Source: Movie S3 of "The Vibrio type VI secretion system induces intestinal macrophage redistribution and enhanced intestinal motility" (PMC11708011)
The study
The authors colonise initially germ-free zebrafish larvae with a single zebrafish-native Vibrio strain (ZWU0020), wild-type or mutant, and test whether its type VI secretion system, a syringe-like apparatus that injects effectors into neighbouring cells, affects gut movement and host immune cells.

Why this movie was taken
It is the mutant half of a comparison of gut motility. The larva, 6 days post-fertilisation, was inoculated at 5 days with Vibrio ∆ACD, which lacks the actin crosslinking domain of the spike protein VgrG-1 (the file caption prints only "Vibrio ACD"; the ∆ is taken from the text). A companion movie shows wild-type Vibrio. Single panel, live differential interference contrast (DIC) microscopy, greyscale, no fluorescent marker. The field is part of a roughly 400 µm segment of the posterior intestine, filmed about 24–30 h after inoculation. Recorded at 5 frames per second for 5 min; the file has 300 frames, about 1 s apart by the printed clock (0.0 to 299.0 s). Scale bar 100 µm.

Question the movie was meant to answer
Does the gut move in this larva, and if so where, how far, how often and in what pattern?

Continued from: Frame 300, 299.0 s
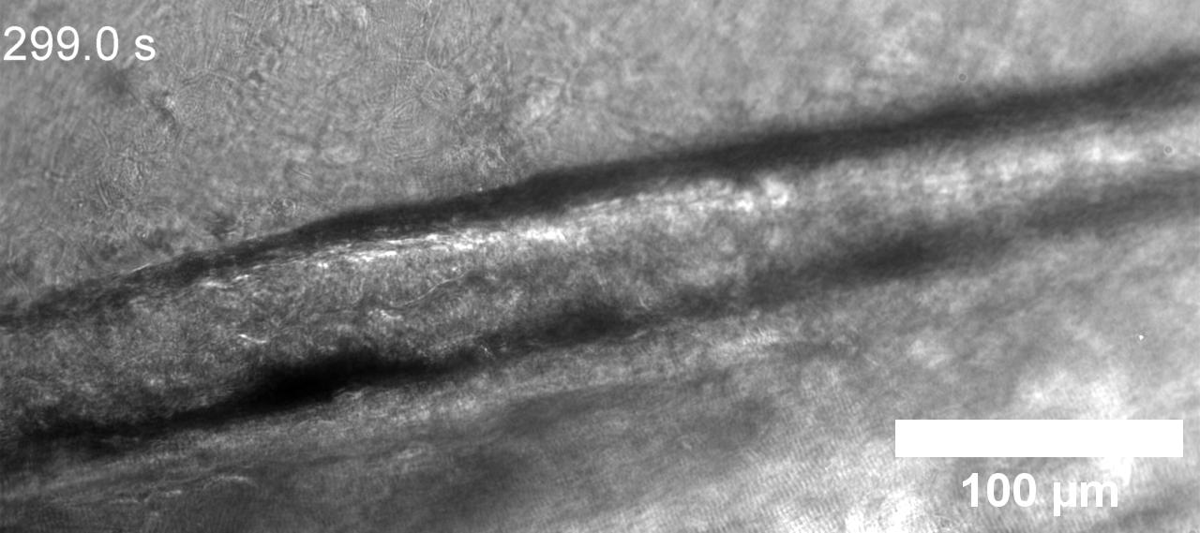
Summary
Enteric neurons and interstitial cells of Cajal normally pace the gut's smooth muscle. Here the posterior intestine shows a regular rhythm against still trunk muscle. Ten episodes start beside the pigment patch, near 20, 53, 85, 116, 148, 177, 209, 237, 266 and 298 s, about 31 s apart; the last is cut off by the end of the recording.

In each complete episode a wave runs along the segment. Tissue beside the patch begins to slide away from the patch end, and the start spreads along the tube, taking about 5-10 s to cover some 250 µm (roughly 25-50 µm/s). The tissue slides 2-6 µm out, then back over the next several seconds. Both margins bow outward as it passes, widening the 60-65 µm tube by about 2-5 µm, and the widening also peaks later farther along. The gut then settles for 10-20 s. The uneven-wall state (as at 93 and 219 s) is therefore probably the active phase and the longer hold the rest. The narrowing over the first 8 s looks like the end of an episode begun before recording. No constriction closes the lumen and no net transport is visible.

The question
The movie answers it. The gut moves about twice a minute, regularly, for the whole 5 min. Motion is strongest beside and beyond the pigment patch and weaker toward the far end, where sharpness is also poorer. The pattern is a shallow wave that travels in the same direction in all nine complete episodes. Which end is nearer the vent cannot be read from this field, and in other larvae rectal contractions can run either way (PMC11611181), so I do not call the wave forward or backward.

In the wild-type companion the same measurement gives a similar period, about 33 s, and waves that also travel along the tube, but lengthwise motion nearly three times as fast on average (0.8 against 0.28 µm/s). That fits the actin crosslinking domain contributing to contraction strength rather than timing, and the type VI system of the related V. cholerae is reported to drive strong gut contractions (PMC13229379). One larva of each kind cannot establish the effect.

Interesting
1. The tube widens, and no measurable narrowing precedes it. Longitudinal shortening, local relaxation, or contents pushed in by a contraction elsewhere could cause this. The travelling lengthwise slide is certain; the muscle layer responsible is not. A smooth-muscle calcium reporter with optical sectioning would separate these.

2. Wave strength varies while timing holds. The sixth episode is weak, the fourth strong, and the far part's outward slide tends to shrink from about 4 to 1 µm over the recording. Muscle drive may be changing, but I have low confidence: the body drifts by 2-3 µm and the fingerprint-like pattern beside the gut, probably skin microridges, also changes, suggesting focal drift. Longer, focus-stabilised or volumetric recordings would test it.

3. The intervals vary little, about 27-34 s, perhaps shortening slightly. Regularity suggests a pacemaker rather than sporadic reflexes; I am confident of the regularity, but not the source or shortening. Blocking neuronal activity, or separately inhibiting interstitial-cell Ano1 channels, would help identify the pacemaker.

